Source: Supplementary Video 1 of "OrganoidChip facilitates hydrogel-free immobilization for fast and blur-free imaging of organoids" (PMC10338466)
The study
The authors build a chip with trapping chambers meant to hold organoids for imaging without hydrogel. They work with canine intestinal organoids grown from biopsy crypts and cardiac organoids made from human induced pluripotent stem cells, and compare imaging on the chip with imaging in conventional culture formats.

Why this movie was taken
It is part of the description of conventional formats, before the chip is introduced. A single organoid sits in culture medium in a well of a flat-bottomed chamber slide, with no chip holding it. It is a single-panel greyscale transmitted-light view that appears to be brightfield, with no fluorescent marker. No drug treatment is mentioned. The caption gives only the video number, so the organoid type (intestinal or cardiac) is not stated. No clock or scale bar is printed, and the frame interval and objective are not given for this file.

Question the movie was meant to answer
How do the position and focus of an unrestrained organoid in a conventional well behave during imaging?

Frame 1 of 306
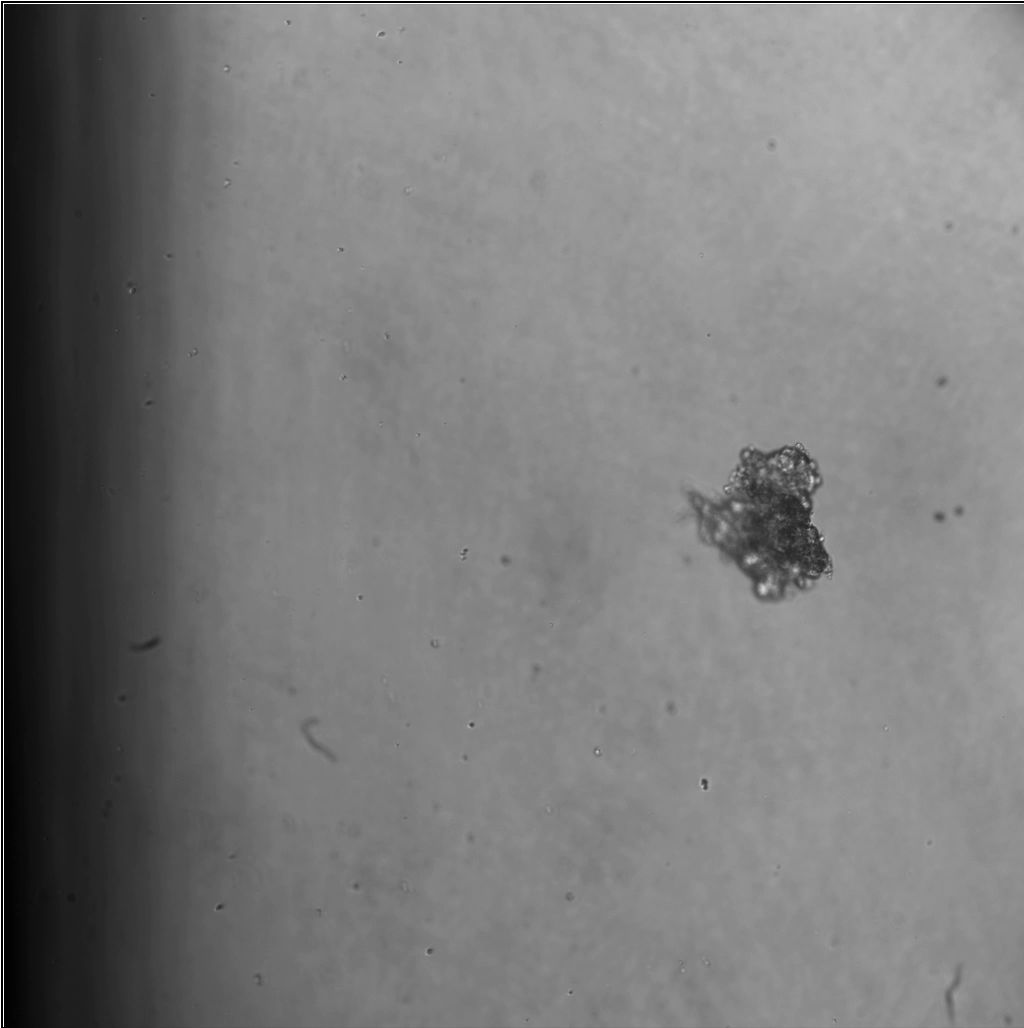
The system is a single organoid, a three-dimensional cluster of cells held together by cell-cell junctions and whatever matrix the cells have made, sitting in liquid medium. In a hydrogel, the surrounding matrix would give the cells something to grip and would hold the tissue in place. Here there is no such support, so unless the organoid adheres to the floor, only its weight, slightly greater than that of the medium, and friction keep it there, and currents in the medium could push, roll or lift it. The movie tests how well it keeps its position and focus under those conditions.

At the start the organoid lies clear of the well wall as a compact, irregular, lobed mass. Its core is dark, probably because many cell layers scatter and absorb light, while rounded, refractile cells or blebs bulge from its edges and one flank tapers into a frayed tip. Some of the rounded bodies may be dying or shedding cells, but brightfield cannot establish that. One lobe is crisp while the opposite bulge and the frayed tip are blurred, so the tissue spans more depth than the focal plane covers. No clear lumen is visible, and one still frame cannot reveal beating, so whether it is intestinal or cardiac remains open.

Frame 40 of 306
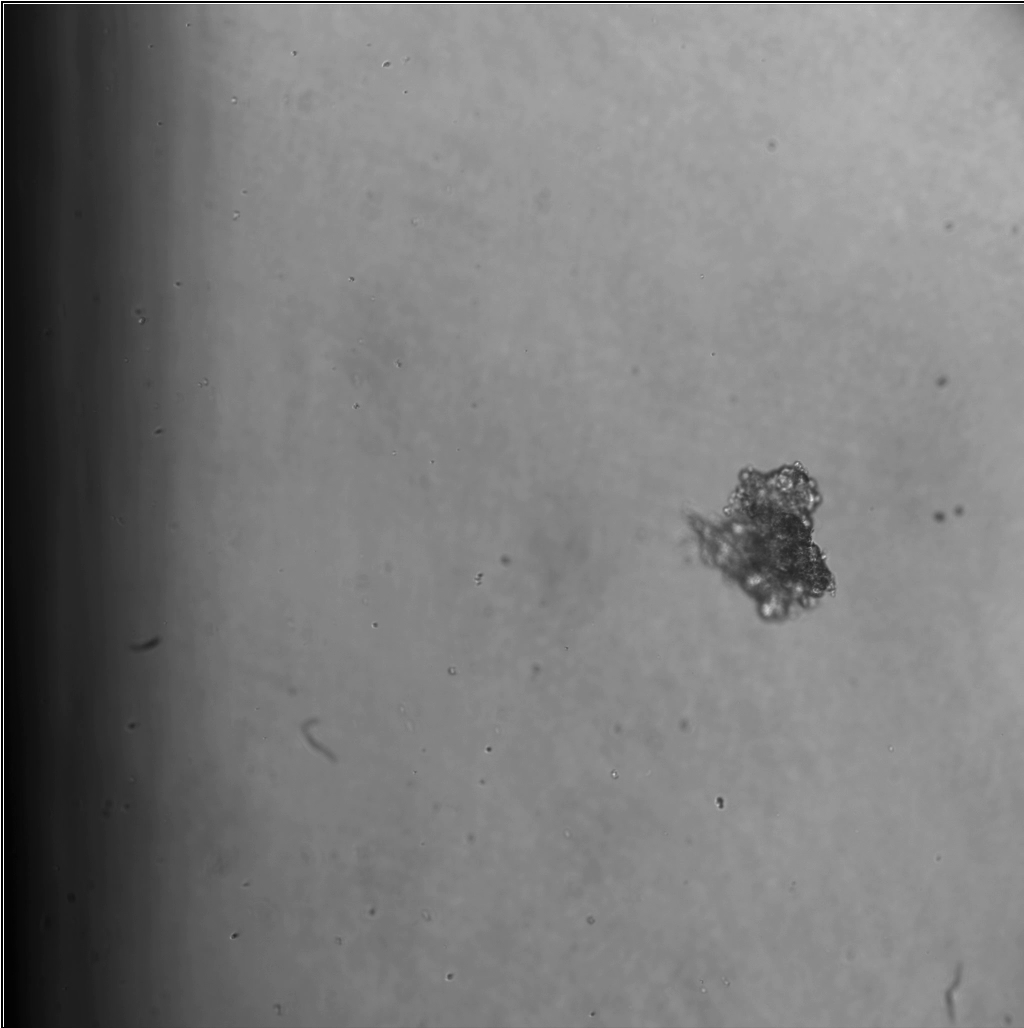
The organoid is not anchored: it drifts as one body roughly parallel to the well wall, by about an eighth of its length, steadily and without a sudden jump. Moving medium is the likeliest driver, because loose particles travel in a similar direction. Stage drift alone would shift everything equally, but the particles nearest the wall move farther along it than the organoid does, and many also move away from the wall while the organoid barely does.

The organoid also turns very slightly, its wall-facing frayed side advancing a little more than the opposite flank, as an uneven flow pushing harder on that side would do. The frayed tip blurs further, so that side may be tilting out of the focal plane.

The lobes keep their arrangement, so the cell-cell contacts hold the cluster together. The cells show no sign of crawling or contracting, and passive transport explains the motion.

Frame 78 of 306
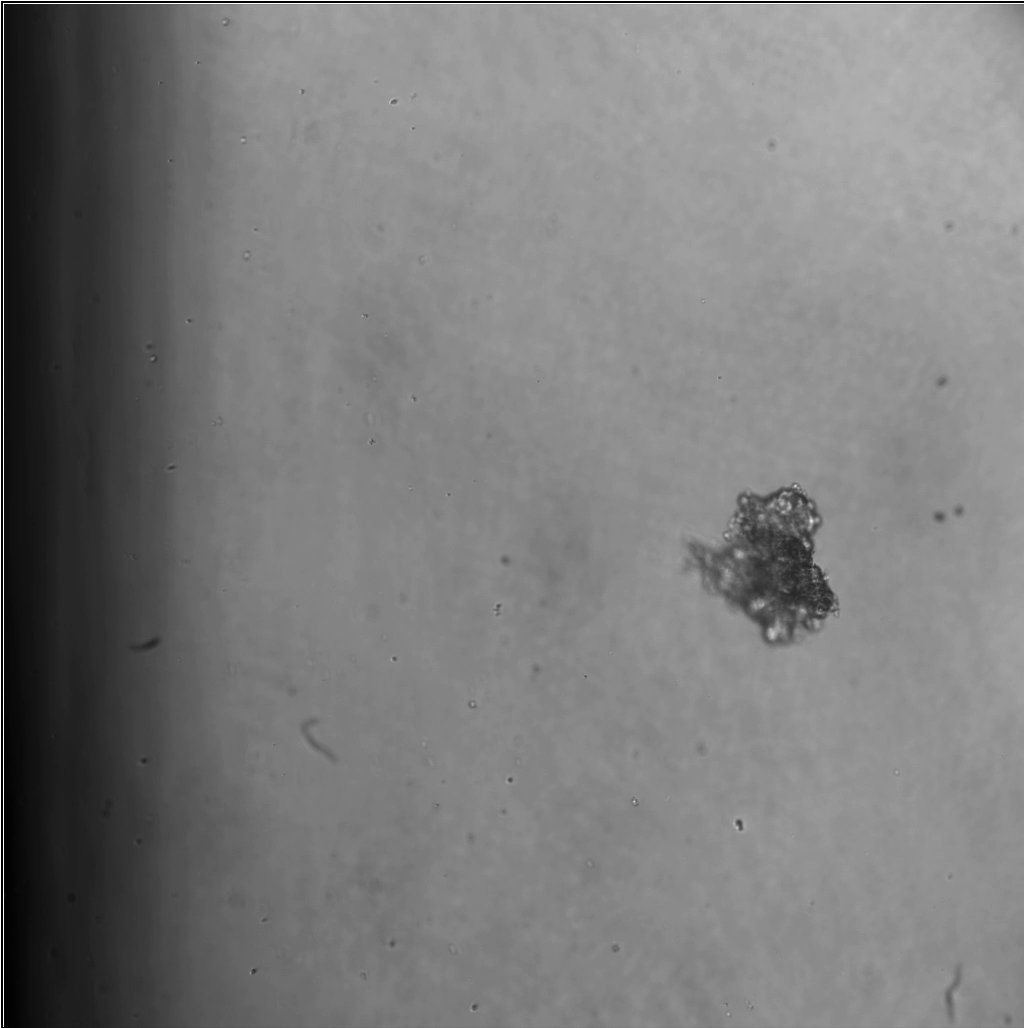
The current in the medium probably keeps carrying the unanchored organoid along the wall, by another seventh or so of its length without a pause. The well wall keeps its place, which excludes stage drift across it, but a straight wall cannot reveal drift along its own length. Several unmoving specks and fibres do not help, because some recur at matching image positions in a recording of another sample, so they lie in the optics. The better evidence for moving medium is that loose particles travel at very different speeds; a smaller, uniform stage drift cannot be excluded. Those beside the organoid travel nearly as far along the wall as it does, with little sign that adhesion to the floor holds it back.

The organoid also turns a few more degrees, its wall-facing frayed flank again leading. Particles nearer the wall go almost twice as far as those level with the organoid, and that velocity gradient would exert a turning force in just this direction.

The frayed flank loses more detail while the far lobe stays fairly sharp, so the cluster is probably tilting as well. Its lobes keep their arrangement, with no visible shedding or contraction: the tissue is moved as a coherent body.

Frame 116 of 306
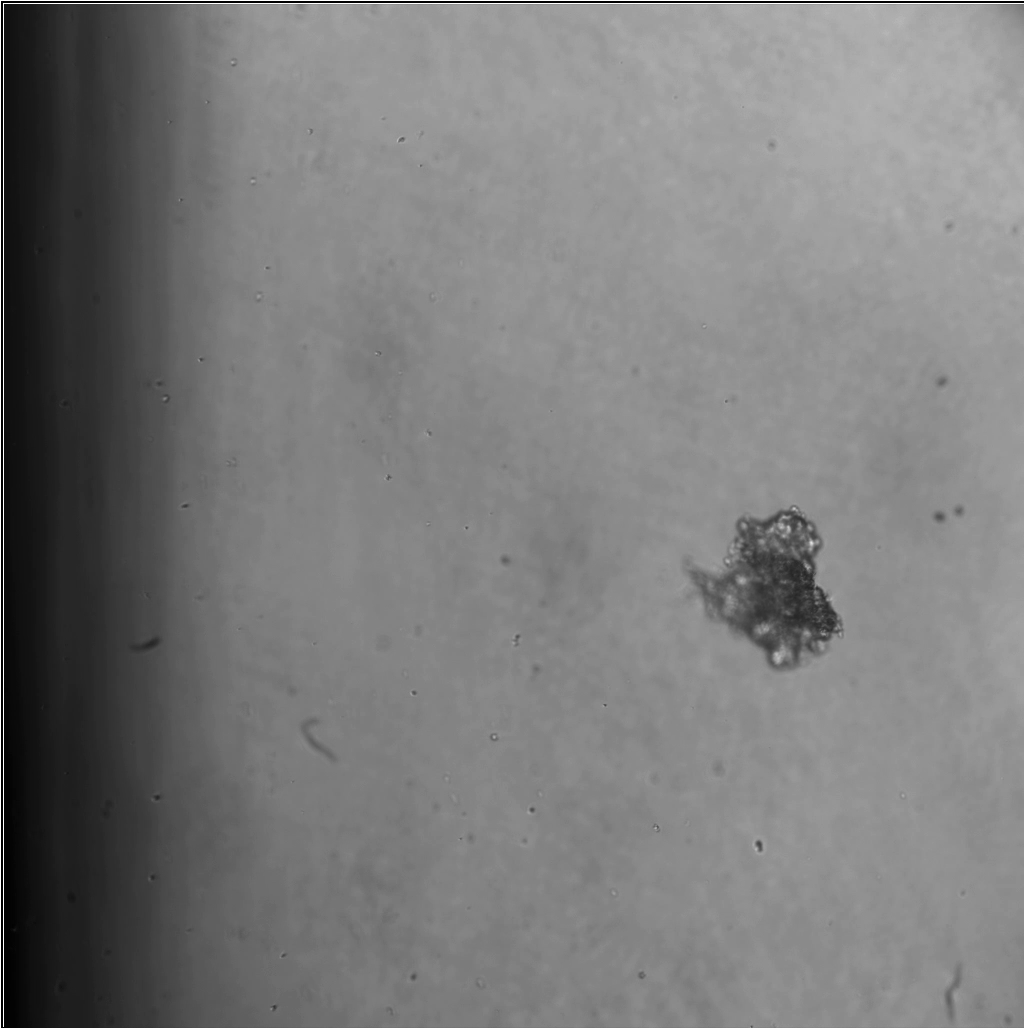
The current still appears to carry the organoid along the wall at the same steady pace, by about another seventh of its length. The continued drift gives no hint that cells are gaining a hold on the floor, although adhesion, if it comes, usually takes much longer than a brief drift.

One detail qualifies the earlier reading that the organoid simply follows the local fluid. Nearby loose particles roughly match its advance along the wall, but they also slide away from the wall, more so downstream, while the organoid shifts outward only slightly. It probably spans depths with different flow, or rubs on the floor.

The cluster turns a few more degrees in the same sense, its trailing lobe lagging sideways behind the opposite bulge. The frayed flank seems to narrow to a single spike, but a blurred, unmoving speck in the optics now overlaps its tip, so the shape is no evidence that loosely held cells are bending in the flow. Faint strands still trail beside that tip. The trailing lobe remains crisper than the frayed flank, though its finest cell detail has begun to soften, and its cells keep their arrangement. No beating is evident.

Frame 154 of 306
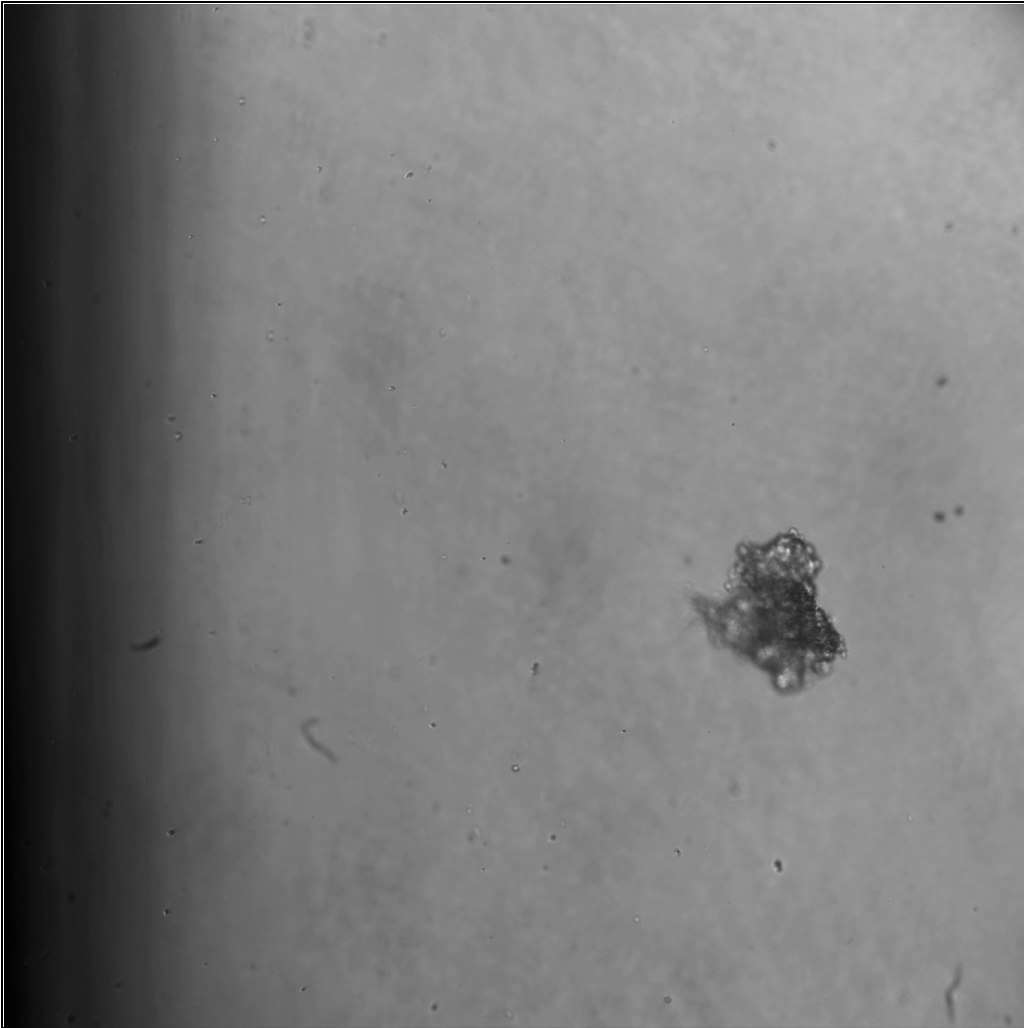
The unanchored organoid is still carried passively along the wall, again by about a seventh of its length with no obvious pause or lurch, so there is still no sign that its cells have gripped the floor. Loose particles near the wall travel about half as far again as the organoid, so the shear persists, and the cluster keeps turning the same way: its frayed, wall-facing flank advances most, and its leading bulge swings slightly outward while the trailing lobe barely does.

The frayed flank is now clear of the speck that overlapped its tip, and its fine, splayed strands show plainly. They were already faintly visible at the start, so they are a lasting part of the cluster and have not just formed or torn loose. They could be matrix, mucus or loosely attached cells. The speck itself is not a shed cell, because it stays put as the flank moves off it.

The lobes keep their arrangement, so cell-cell cohesion holds, and no beating is evident.

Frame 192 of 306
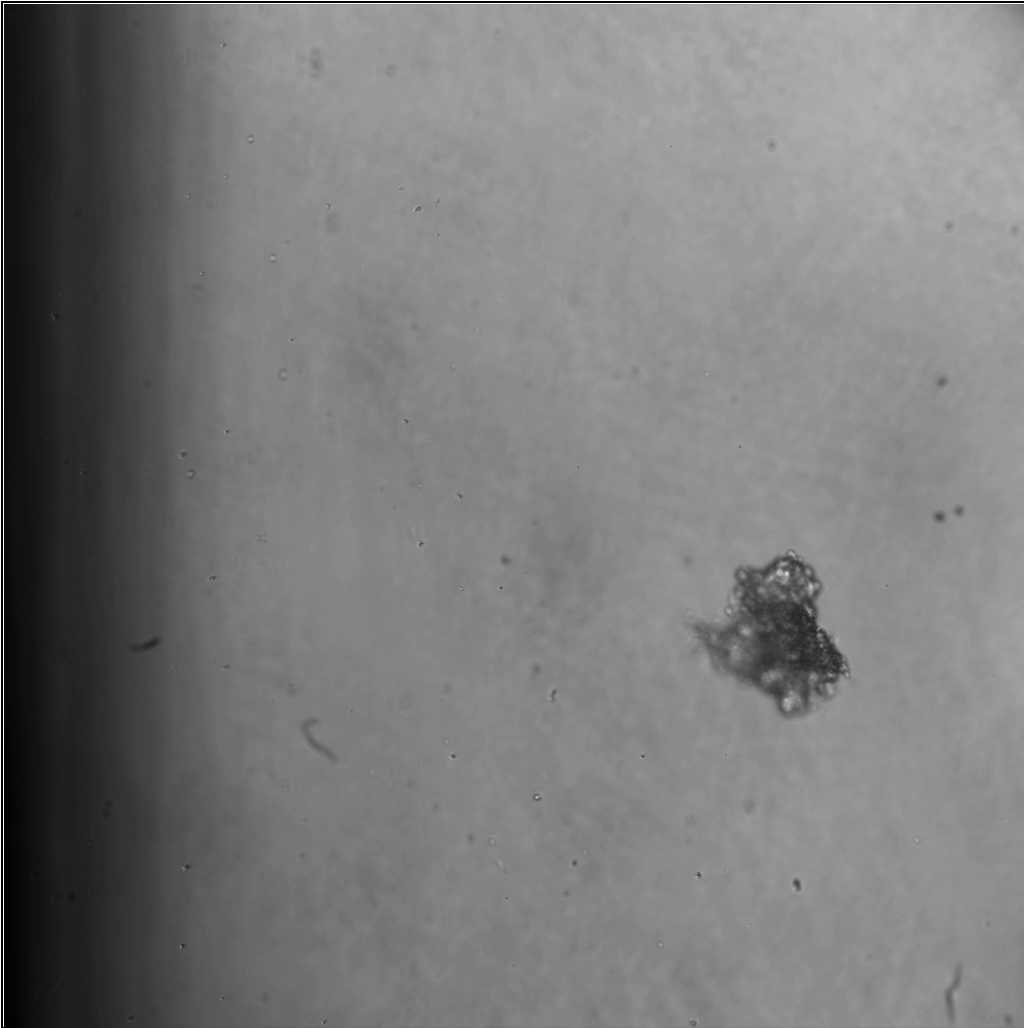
The unanchored organoid stays a passive passenger in the medium, travelling along the wall by another seventh or so of its length. Because its pace has hardly changed, a sustained circulation, perhaps convection from warming or evaporation, now seems likelier than a dying disturbance, although without a timescale that is a guess.

The flow fans away from the wall: a loose particle just behind the trailing lobe moves nearly straight along the wall, like that lobe, while one ahead of the leading bulge moves almost as far outward as along. This helps explain the continuing slow turn, since the outward push grows toward the leading end while the wall-side flow still drives the frayed flank forward. The leading bulge moves outward only slightly, so floor friction or flow differences with depth remain possible.

The lobes and splayed strands keep their arrangement. The cells show no shedding, spreading or beating, and the trailing lobe remains sharper than the frayed flank.

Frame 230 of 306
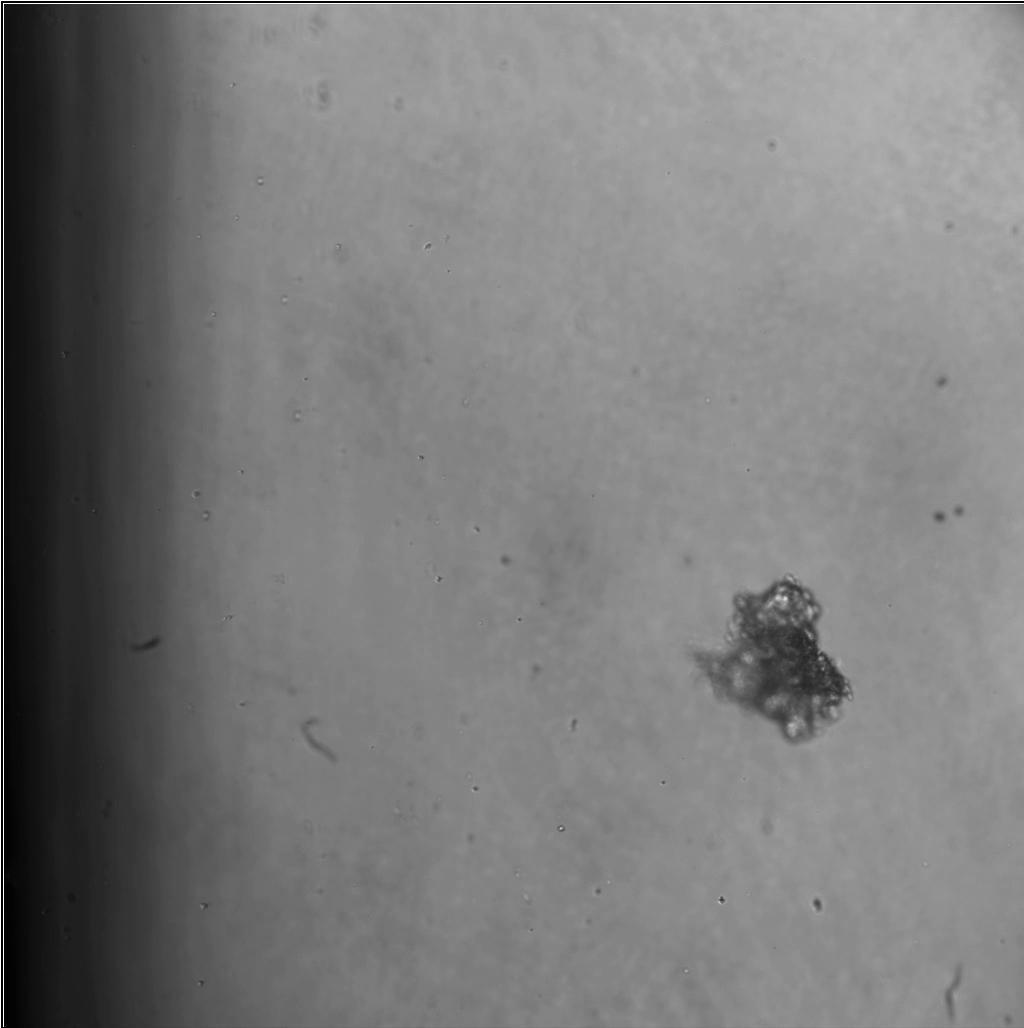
The medium still appears to carry the unanchored organoid along the wall at much the same pace, another seventh or so of its length, bringing its total drift to most of one body length. No pause or pivot about a fixed point appears, so its cells show no sign of having gripped the floor.

The organoid turns another two to three degrees in the same sense, no less than before: its frayed, wall-facing flank advances slightly farther than the opposite flank, and the leading bulge shifts a little outward while the trailing lobe does not. The driving shear persists, with particles near the wall travelling about half as far again.

The frayed flank's strands and the leading bulge look softer, while cells on the trailing lobe and far flank lose much less detail. That fits slow tilting more than a uniform change of focus, though bending strands could contribute. The cluster otherwise keeps its form, so cell-cell cohesion is withstanding the flow; no shedding, spreading or beating is evident.

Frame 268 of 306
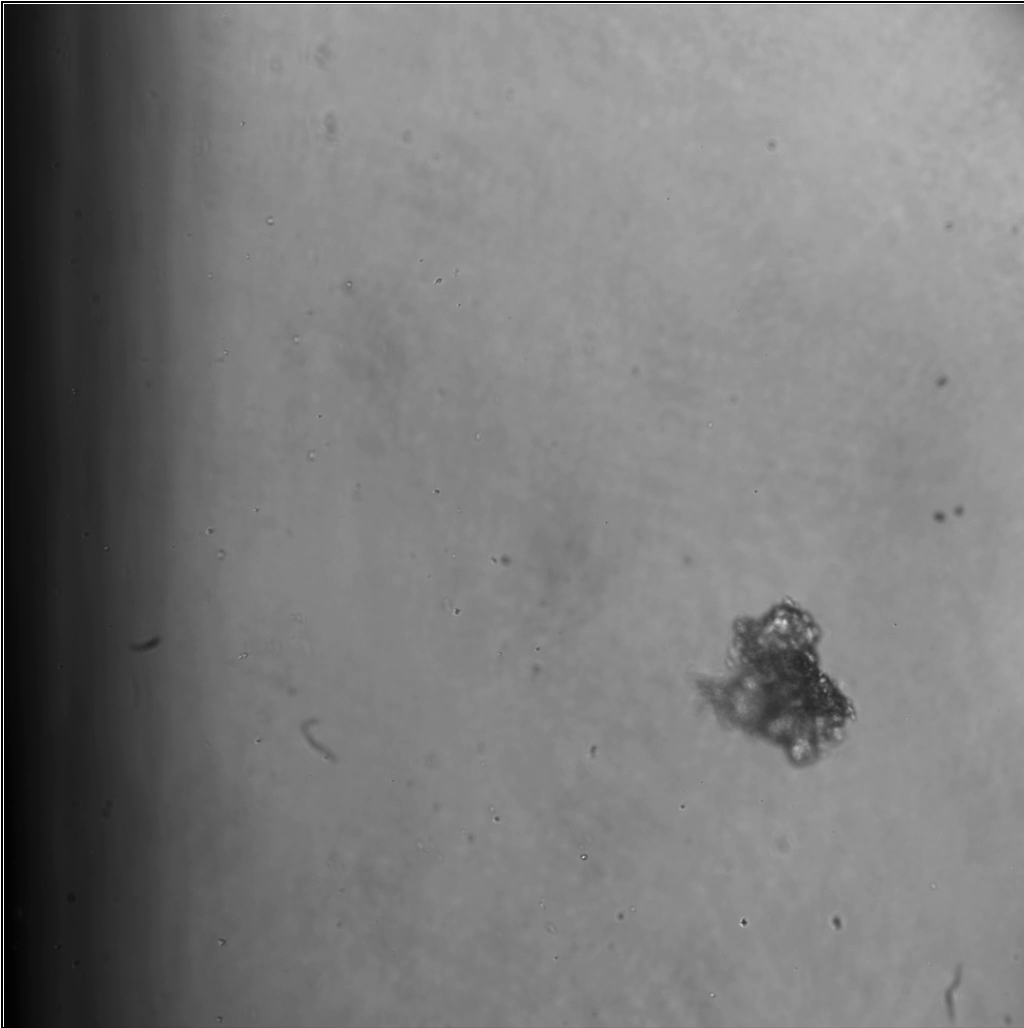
The medium appears to keep carrying the organoid along the wall at an unchanged pace, by another seventh of its length, so total drift is now close to one body length. Its cells have still gained no visible hold on the floor.

I would now give less weight to floor friction, which I offered for the organoid's small outward movement. Friction should slow both components of its motion, yet it matches or slightly exceeds the along-wall advance of particles just behind and ahead of it. Those ahead move about as far outward as along, whereas its leading bulge shifts outward only slightly. The tissue probably feels a different flow because it spans other depths.

The shear still turns it by two to three degrees, with the frayed flank gaining on the trailing lobe. The trailing lobe now loses detail about as fast as the frayed flank, most of all among the rounded cells on its wall-facing edge, while the far flank changes less. Defocus is therefore spreading across the cluster, as tilting combined with a small change of height would do. Cohesion holds, with no visible shedding or spreading. The outline of the lobes neither shrinks nor swells rhythmically from frame to frame, so no beating is evident, though contractions faster than the frame interval would escape.

